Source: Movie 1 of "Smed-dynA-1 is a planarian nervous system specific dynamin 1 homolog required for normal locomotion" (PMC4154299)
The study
The authors identify planarian dynamins (GTPases that pinch vesicles off the plasma membrane), knock each down by feeding worms double-stranded RNA, and examine tissues, regeneration and behaviour. Control worms are fed dsRNA for unc22, a C. elegans gene that planarians lack.

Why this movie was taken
It belongs to a set recording how single worms move, for comparing body shape and movement between control, knockdown and drug-treated animals. One whole worm moves freely in a petri dish under a stereo microscope, in greyscale, with no fluorescent marker. Single panel, 5 frames per second; the clock at top left gives real time in seconds, 0.0 to 10.2. Scale bar 1 mm.

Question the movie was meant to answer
How does this worm move across the dish, and does its body shape change as it does so?

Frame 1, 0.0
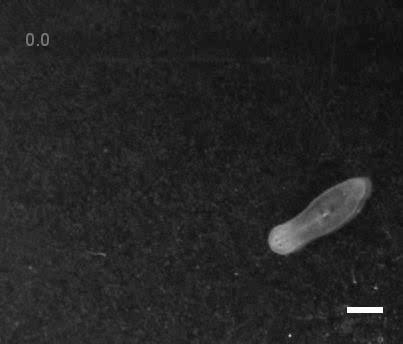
The animal is a whole planarian, a flatworm that normally travels by gliding: multiciliated cells of the ventral epidermis beat against a layer of secreted mucus and push the body forward at nearly constant length. Beneath the epidermis, circular, longitudinal and diagonal muscle fibres, with dorsoventral fibres through the body, steer and reshape the worm under control of the brain and ventral nerve cords [PMC4744845]. When cilia or mucus fail, or the worm is irritated, planarians are known to switch to muscle-driven inching, with cycles of shortening and stretching. Dynamin could affect movement through membrane traffic in epidermal, secretory, nerve or muscle cells. This worm is very probably the control(RNAi) animal, because the paper's other three movies fit the two knockdown movies and the drug movie, so what it does should show the baseline: gliding at steady length or cycling its shape.

The two eyespots mark the head, which points away from the broader trunk; the pale spot in the mid-trunk probably lies over the pharynx. The worm is about 3.3 mm long and nearly straight, but its head is rounded, its trunk widens behind a slightly narrower neck, and its tail ends bluntly instead of tapering. A fully extended glider is usually slimmer and more pointed behind, so the body wall muscle may be partly contracted. One frame cannot separate that from a fixed body shape or show movement.

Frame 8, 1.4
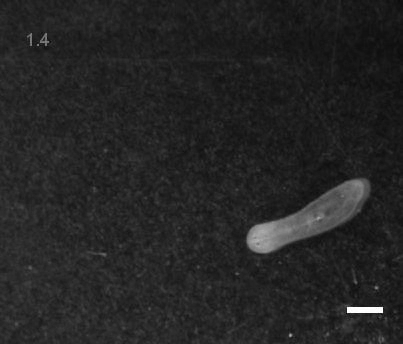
The worm is lengthening by muscle rather than gliding as a unit: its head advances about 0.6 mm while its tail tip stays almost in place, and the body stretches from roughly 3.3 to 3.8 mm. The pale mid-trunk spot moves forward only about 0.2 mm, so extension is shared along the body, and the trunk slims as it lengthens. That pattern fits circular and probably dorsoventral fibres squeezing soft tissue forward while longitudinal fibres relax, with the rear held by mucus or adhesive secretions. Cilia under the front may also help pull.

The head barely advances for the first 0.4 s, then accelerates as the front swings to one side and the body curves, probably through unequal longitudinal muscle tension on the two sides. The change argues against a fixed stubby shape and supports the earlier idea of partial contraction. One stretch could begin an inching cycle or simply be relaxation before gliding; whether the tail is drawn up by shortening will decide.

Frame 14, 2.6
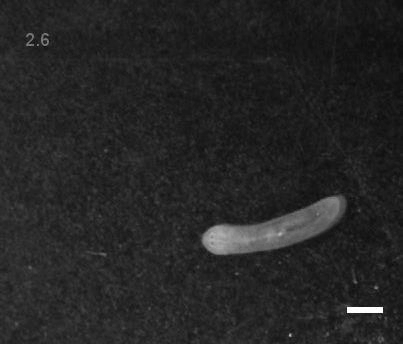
The worm is now travelling as a whole, probably shifting from a muscle-driven stretch into cilia-driven gliding. The head moves about 1.25 mm in 1.2 s with no pause, speeding up slightly, and the tail, nearly anchored before, starts slowly and approaches the head's pace by the end.

The tail is not drawn up by shortening: the body lengthens further, from about 3.8 to 4.2 mm. This weakens the inching interpretation, so the earlier stretch looks more like the start of a glide, though a slow cycle could still follow. About 1 mm/s is at the lower end of the 1–5 mm/s usually given for gliding planarians [PMC9362985], which suggests that ventral cilia and mucus are supplying thrust, although neither is visible here.

Most of the new length arises behind the pale mid-trunk spot, where the broad trunk slims and the neck becomes less distinct. Longitudinal muscle there is probably releasing its contraction. At the same time the head steers right: the line joining the eyespots turns by roughly 20°, mostly in the last 0.4 s, and the front trunk begins to follow while the tail still points along the old course.

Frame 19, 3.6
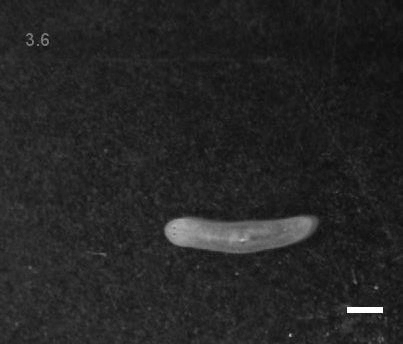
The worm has settled into steady forward gliding. Its head advances about 1.1 mm in 1.0 s in nearly equal steps, and the pale mid-trunk spot moves just as far. The tail, almost fixed at the start of the movie, covers nearly 1.0 mm. Body length changes little, from about 4.2 to 4.3 mm, with the small gain behind the pale spot. No shortening wave passes along the body, which further weakens the inching reading and fits ventral cilia pushing on mucus, though neither is resolved.

The head now holds nearly the heading it has just chosen, and the rest of the body turns in behind it: the line joining the eyespots hardly rotates, while the front trunk, rear trunk and tail each swing right by roughly 15°. Slightly unequal longitudinal muscle tone probably holds the curve as it passes, while cilia supply thrust.

The blunt head and tail persist during gliding, so the initial contraction explains only part of the stubby outline. Residual muscle tone or this animal's normal shape could account for the rest.

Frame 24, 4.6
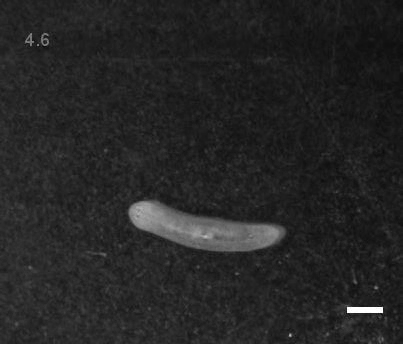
The worm keeps gliding at a steady pace while steering into a further turn toward its right. Its head advances about 1.1 mm in 1.0 s in nearly equal steps, and the pale mid-trunk spot and tail each cover about 1.0 mm. Body length creeps up to about 4.45 mm, and no wave of shortening or widening passes along the trunk. This extends the case for ventral cilia supplying continuous thrust, with little of it coming from cyclic muscle contraction.

Muscle is still at work in the steering. The line joining the eyespots rotates by only about 10–15° as the head swings, so longitudinal fibres along the right side of the front are probably shortening slightly more than those on the left. Trunk and tail rotate by a similar amount behind it, so the body keeps the same gentle curve throughout: a new bend enters at the head about as fast as the old one leaves through the rear. The rounded ends remain, so this stubby outline does not prevent steady gliding.

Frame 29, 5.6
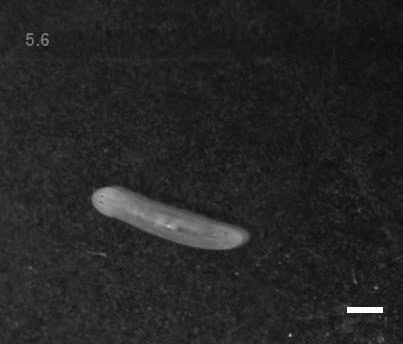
The worm holds its glide while its turn levels off and the body straightens. Its head advances about 1.1 mm in 1.0 s in nearly equal steps, with the pale mid-trunk spot and tail each covering a little over 1 mm. Length along the body stays close to 4.5 mm, and trunk width hardly changes. Steady travel has now lasted about three seconds without a pause or a contraction wave, as expected if ventral cilia beat continuously against mucus. In other S. mediterranea, peristalsis runs at about 0.26 cycles per second with length changes near 23% [PMC6894859]; a wave of that size would show here, but three seconds is still shorter than one such cycle.

The front keeps to much the same heading while trunk and tail swing into line behind it, the tail tracing the curve the trunk has just left. Longitudinal muscle tone on the two sides is therefore probably evening out as the head stops adding to the turn. A slight bend remains, and the blunt ends persist without slowing the glide.

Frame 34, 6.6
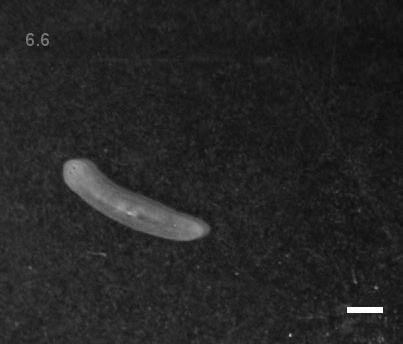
The worm makes a sharper right turn without interrupting its glide, so the levelling-off noted earlier was only a pause in steering. For about the first 0.6 s the front holds nearly its previous course. Over the last 0.4 s the head swings further right, the line joining the eyespots turns by roughly 20–25°, and a bend forms behind the head with the right flank on its inner side. Longitudinal fibres there are probably shortening while those on the left lengthen. Unequal ciliary beating could contribute, but so local a bend favours muscle.

Thrust seems unaffected: the head, pale mid-trunk spot and tail each travel about 1.1 mm in 1.0 s, and length along the curved body stays near 4.5 mm. The trunk and tail have yet to adopt the new heading. A quick change in front-end shape with no change in speed further supports cilia for propulsion and muscle for steering, and shows that this worm can bend briskly despite its stubby outline.

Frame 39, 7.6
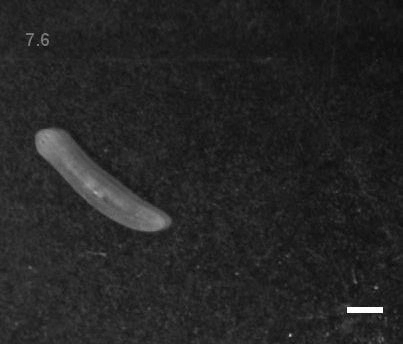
The worm carries its turn backward along the body while gliding on. The head stops swinging and holds its new course, the neck and front trunk straighten behind it, and the curve now lies mainly behind the pale mid-trunk spot. Head, spot and tail each travel about 1.1 mm in 1.0 s, yet the tail's course still differs from the head's by roughly 35°, with the spot's course in between. Each part follows nearly the track of the part ahead, with no obvious sideways skid.

That is what locally directed thrust would produce: ventral cilia all along the body probably push each region along its own axis, so only the front needs to choose a direction. Longitudinal muscle tone must still adjust as the bend passes, either driven in sequence through the nerve cords or yielding passively; these frames cannot tell which. Length stays near 4.5 mm with no shortening wave, so the moving bend is steering, not inching.

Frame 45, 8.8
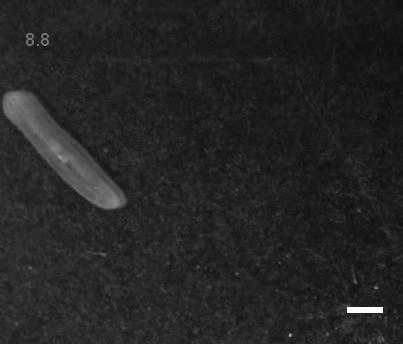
The worm is completing its right turn: the front holds its new heading while the rear swings into line and the body becomes nearly straight. The tail's course differs from the head's by about 35° at first and only about 15–20° by the end, leaving a shallow curve behind the pale mid-trunk spot. This supports the earlier reading that the head chooses direction and the rest follows. Longitudinal muscle in the rear is probably returning to even tone on the two sides, though passive recoil of the body wall would look similar.

Head, spot and tail each travel about 1.4 mm in 1.2 s, the same pace as before, and length stays near 4.5 mm. Because the body unbends without gaining length or speed, muscle appears to redistribute tension between its sides while ventral cilia probably keep up the thrust. The rounded head and blunt tail remain even as the body straightens, so turning does not explain them.

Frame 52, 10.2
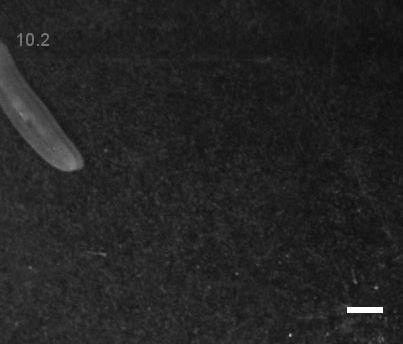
The worm is still gliding at an unchanged pace while its head leaves the field, and it steers right again. The pale mid-trunk spot and the tail each travel about 1.6 mm in 1.4 s, and the distance between them stays near 2.2 mm, so no shortening wave passes through the rear. Total length can no longer be measured. The visible front angles further right, by roughly another 10–15°, with a shallow concavity in the right flank that deepens as the head goes out of view. Right-side longitudinal muscle is probably shortening slightly again, and the rear follows on a less turned course.

The movie therefore shows one initial stretch from about 3.3 to 4.5 mm, then more than seven seconds of travel at about 1.1 mm/s with repeated bends but no inching. In other S. mediterranea a peristaltic cycle lasts about 4 s [PMC6894859], so this is long enough to have shown one. That points to working ventral cilia and mucus, with muscle for steering, as expected of a control worm. The tail remains blunt, so a tapered tail is not needed for gliding at this speed.

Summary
A planarian typically glides on multiciliated ventral epidermal cells that beat against secreted mucus, while body wall muscle under nervous control sets its shape and direction. This worm, very probably the control(RNAi) animal, starts short, about 3.3 mm, with a broad trunk (0.0). By 1.4 s its head has advanced about 0.6 mm while the tail stays nearly fixed, probably as circular and dorsoventral muscle squeezes the body and longitudinal muscle relaxes. The tail joins the movement by 2.6 s, when the worm is about 4.2 mm long.

From about 3 s the head, mid-trunk and tail travel together at about 1.1 mm/s. Length settles near 4.5 mm from about 5 s and stays there until the head leaves the field. The head turns right repeatedly (near 2.6, 4.2 and, most sharply, 6.6 s, and again at the end), and each bend passes backward as the rear follows (3.6 and 7.6–8.8 s). This suggests continuous ciliary thrust with muscular steering, although cilia, mucus and muscle fibres are not resolved.

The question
The worm crosses the dish by what looks like smooth gliding. Its shape changes in two ways: one early extension of roughly a third (0.0 to 5.6 s, mostly by 2.6 s), then repeated bending at nearly constant length (5.6 and 7.6 s). No repeated shortening and stretching appears. Peristalsis in this species is known to run at about 0.26 cycles per second with length changes near 23% [PMC6894859], so the more than seven seconds after the stretch should have shown at least one cycle. The rear half keeps its length through 10.2 s, although the head has left the field.

The movie answers clearly how this individual moves and changes shape. It answers only partly what drives the movement, because cilia are not visible. By itself it cannot show an effect of dynamin loss. In the paper's other movies, identified here by file order, the knockdown worms move at only about 0.2–0.3 mm/s and the drug-treated worm repeatedly shortens and stretches by about 30%, so fast gliding at steady length sets this worm apart. One worm per movie is too few to measure the difference.

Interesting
1. Extension runs from front to rear: most length ahead of the pale spot is gained by 1.4 s, and the rear catches up later. The outline also gains roughly a fifth in area by 5.6 s, because mean width falls only slightly, so at constant volume the worm must also flatten. Longitudinal muscle may relax in sequence while dorsoventral or diagonal fibres flatten the body, or the moving front may stretch an adhering rear. I am confident of the order and fairly confident of the area gain, not of the cause. Filming many starts from the side, with and without mild muscle relaxation, could separate these.

2. Every clear turn is to the right, totalling roughly 80–90°, with no obvious loss of speed. The worm could be turning away from light, as this species is known to do [PMC4446096], following another cue or have a left-right bias. The turning is clear, but one worm cannot show a bias. Repeated tracks under uniform, then rotated, illumination would test it.

3. The head and tail stay blunt during full-speed gliding. Worms in the other movies also show rounded heads, so this outline does not mark a genotype. Residual muscle tone, an incompletely grown body or normal variation could explain it; I am unsure which. Comparing size-matched control and knockdown worms before and after muscle relaxation, with muscle staining, would help.

